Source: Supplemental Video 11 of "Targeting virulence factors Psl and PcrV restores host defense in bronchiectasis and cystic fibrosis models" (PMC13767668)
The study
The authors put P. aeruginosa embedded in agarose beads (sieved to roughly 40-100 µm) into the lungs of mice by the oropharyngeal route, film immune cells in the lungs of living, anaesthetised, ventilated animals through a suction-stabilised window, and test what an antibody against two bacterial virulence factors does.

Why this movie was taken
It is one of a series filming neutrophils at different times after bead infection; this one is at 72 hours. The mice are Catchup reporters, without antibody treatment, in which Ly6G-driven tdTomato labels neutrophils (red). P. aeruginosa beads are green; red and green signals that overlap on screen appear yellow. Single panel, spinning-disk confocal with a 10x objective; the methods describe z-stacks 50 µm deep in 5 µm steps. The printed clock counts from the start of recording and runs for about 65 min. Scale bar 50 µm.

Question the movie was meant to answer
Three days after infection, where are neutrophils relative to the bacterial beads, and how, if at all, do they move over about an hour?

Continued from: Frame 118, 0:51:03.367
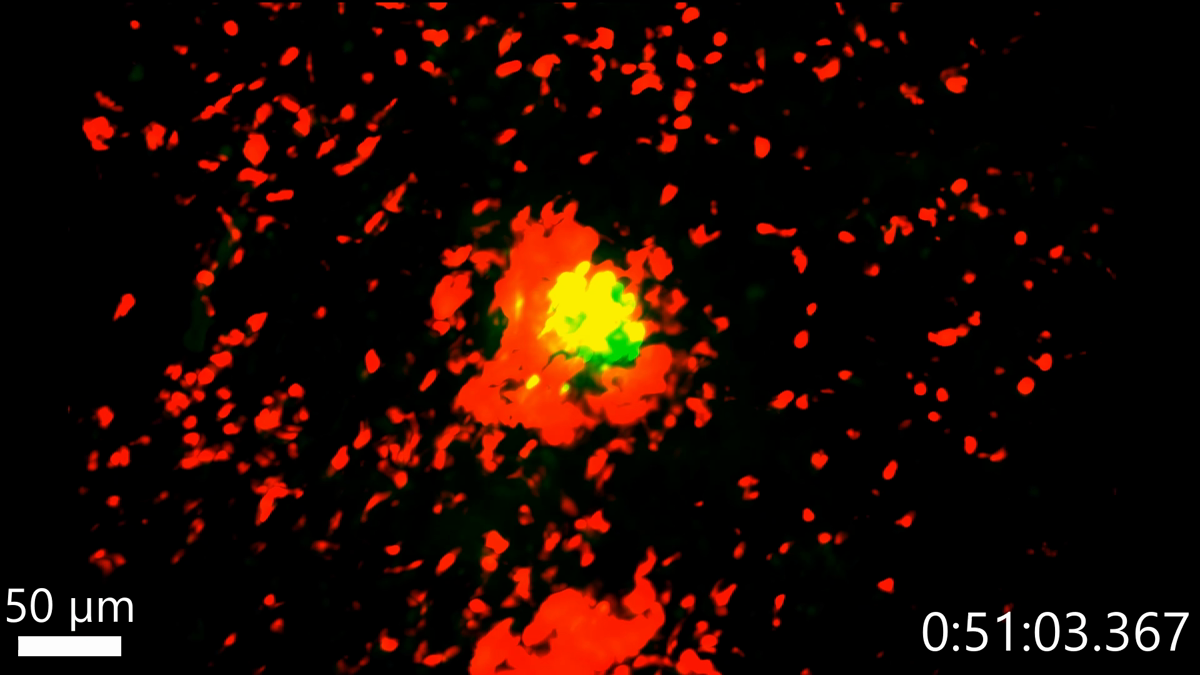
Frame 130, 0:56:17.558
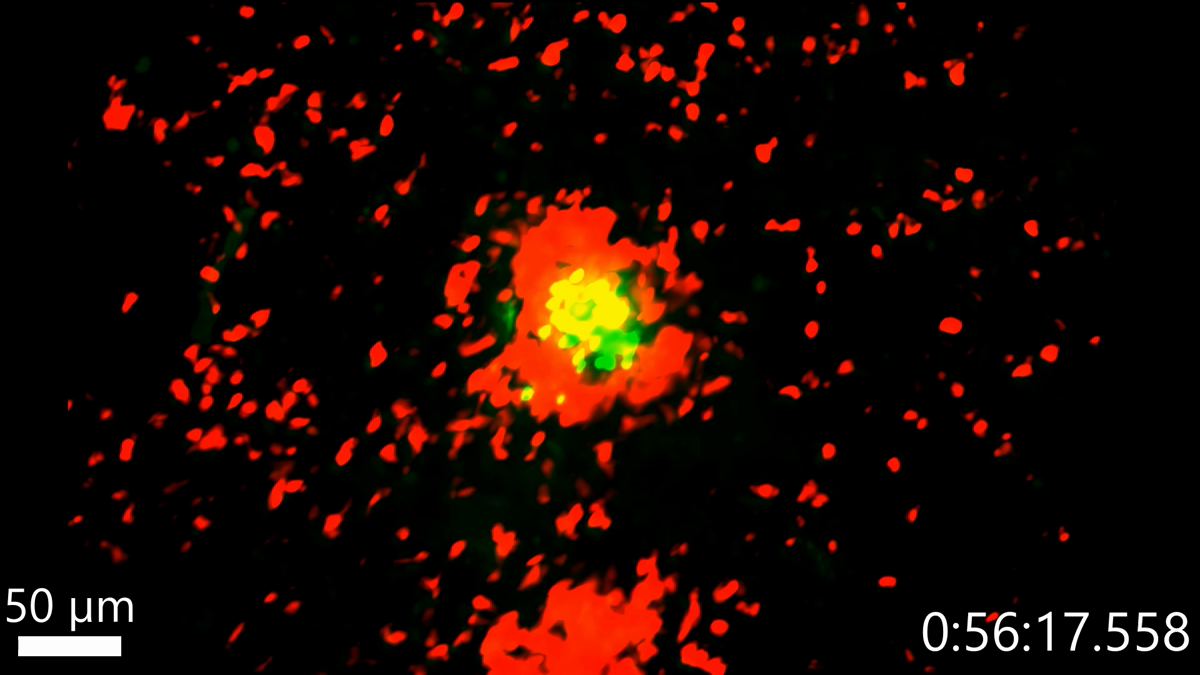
Neutrophils still surround the bacteria without visible net recruitment after another five minutes, and their cover falls again. Single cells on both sides of the bead and both dense masses shift one way, then largely back. Most end about 3-7 µm from where they began and one far clump about 12 µm, fitting an unevenly deforming lung. The compact group beside the main mass keeps its gap, so it is still not being absorbed.

With the stretching lifted, the bacterial core resolves into many rounded foci a few micrometres across, some in a ring. *P. aeruginosa* grown in alginate beads forms dense clusters (PMC5394317), and these are probably such clumps, or bacteria gathered by neutrophils. The two outlying foci also become compact dots, confirming that their streak shape was smear.

The tdTomato-poor bacterial patches have grown from about 19% to 24% of the core, mostly along its lower edge. Neutrophils leaving, dying or shifting depth there would fit; escape is not shown. The dark slits in the mass below the core largely vanish in this sharper view, while holes appear in the second mass, so I would not read the slits as stable boundaries between neutrophils.

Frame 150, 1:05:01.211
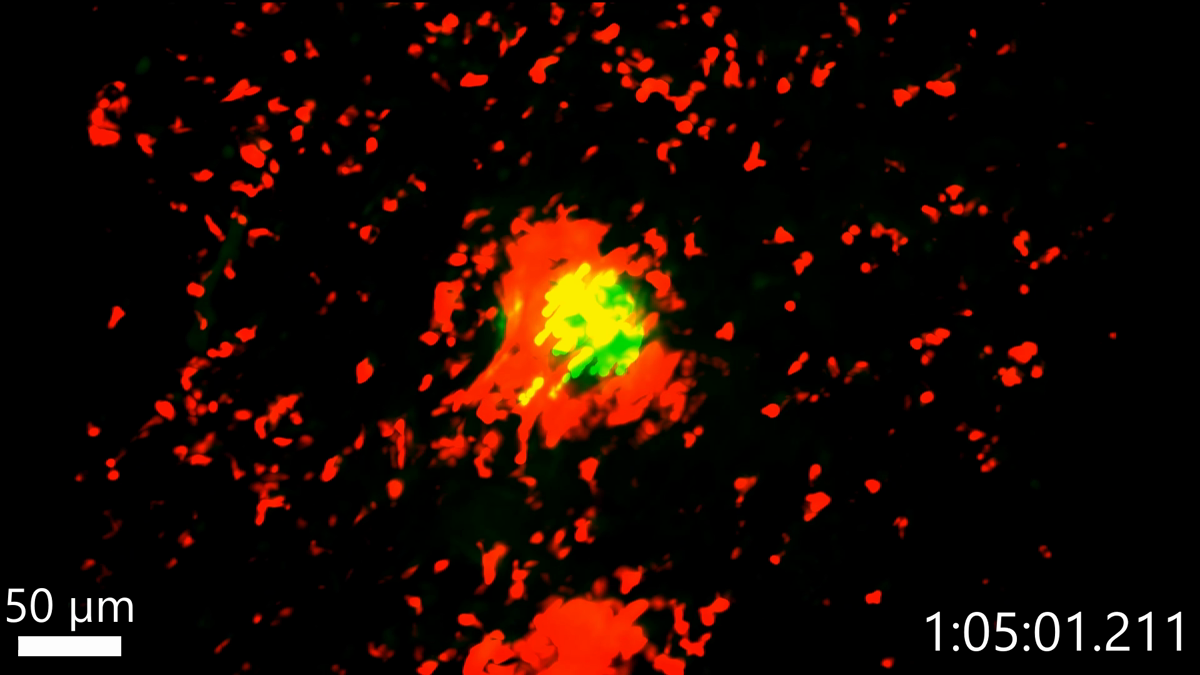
Neutrophils end the recording still packed around the bacteria, with no visible net recruitment over about 65 minutes, but their cover is thinner than at the start. About a quarter of the bacterial core now lacks tdTomato overlap, after peaking near 30% in the last few minutes, whereas almost none did at 0:00; the dense mass is roughly 30% smaller than at 0:08. The bacterial core keeps its size and about three quarters of outlying neutrophils still reach full display brightness, as at the start, so uniform bleaching is unlikely to explain a loss confined to one flank. Neutrophils may have died, left or redistributed, or slow depth change may have removed some from the stack.

Cells on both sides of the bead swing together with both masses and finish displaced by about 10 µm, so the lung moved again. The compact group beside the main mass keeps its gap. On the sparser side, two neighbouring cells become a tight cluster of about three bodies, through crawling, depth change or a doubled image. The bacterial foci alternate between dots and streaks, fitting smeared compact deposits.

This fits an established cluster that is slowly loosening, better than active swarming. Swarming neutrophils are known to desensitize to LTB4 and CXCL2 and stop (PMC9038224), which could hold the rest in place, but balanced arrival and loss inside the mass remains possible.

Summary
Three days after infection, neutrophils are packed around and over a persistent *P. aeruginosa* deposit. In this model, agarose retains the bacteria while bacterial and host attractants bring neutrophils in. At 0:00 a dense tdTomato mass about 130 µm wide surrounds a bacterial core about 50 µm across, with many neutrophils scattered beyond it. Over 65 minutes no stream of cells converges on the core. Most traceable outlying cells keep their neighbours and shift together by up to about 14 µm, which is lung movement; a minority crawls, such as one cell that moves about 20 µm toward the bead and stops between 0:31 and 0:36. Cells at the fringe and between the two masses rearrange locally, as by 0:16 and 0:25. The core and its two outlying foci persist, and rounded bacterial clumps resolve near 0:56.

The main lasting change is loss of neutrophil cover. The uncovered share of the core rises from under 1% at 0:00 to about 4% at 0:16, 8% at 0:25, 16% at 0:39 and 25-30% after 1:00, starting at one edge, while the dense mass loses about 30% of its area after 0:08.

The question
The movie answers this partly. Location is clear at cluster scale: 0:00, 0:16 and 1:05 all show neutrophils massed around the bacteria, with others dispersed in the surrounding lung. A 50 µm stack and saturated signal cannot show whether they are on the bead, inside it or above it.

Movement is mostly local. With lung motion removed, only about 9% of six-minute tracks of outlying cells exceed 10 µm, with no average bias toward the bead (-0.05 ± 0.10 µm). The same measurement gives about 32% in the study's movie of the first three hours, so crawling could have been detected. Active swarming is not evident. New views arrive only about once a minute, and merged cells hide turnover within the mass. One 72-hour field cannot show whether neutrophils kill bacteria.

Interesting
1. The bacterial core loses tdTomato overlap on one side. Neutrophils there may leave, die or redistribute. I am confident that overlap falls, because it falls even between views at matched lung positions. Uniform bleaching is unlikely, since neighbouring neutrophils stay saturated, although single cells look somewhat smaller late on and depth drift remains possible. A death dye, full z-stacks and bleaching controls would test this.

2. The second dense neutrophil mass shows no distinct bacterial signal at any time. It could mark a cleared bead, a deeper one or a secondary cluster. Its existence is certain, its cause unknown. Deeper imaging, then sectioning with bacterial and agarose staining, would distinguish these.

3. Scattered neutrophils mostly stay put yet a few crawl, equally on the crowded and sparser sides. They may occupy different compartments, such as airspace and capillary. In the study's 168-hour movie, intravenous anti-Ly6G marked about a third of scattered neutrophils but added little label beside the bead, so many scattered cells there were intravascular. Whether this holds at 72 hours is untested; the same labelling with motion-corrected tracking would show it.

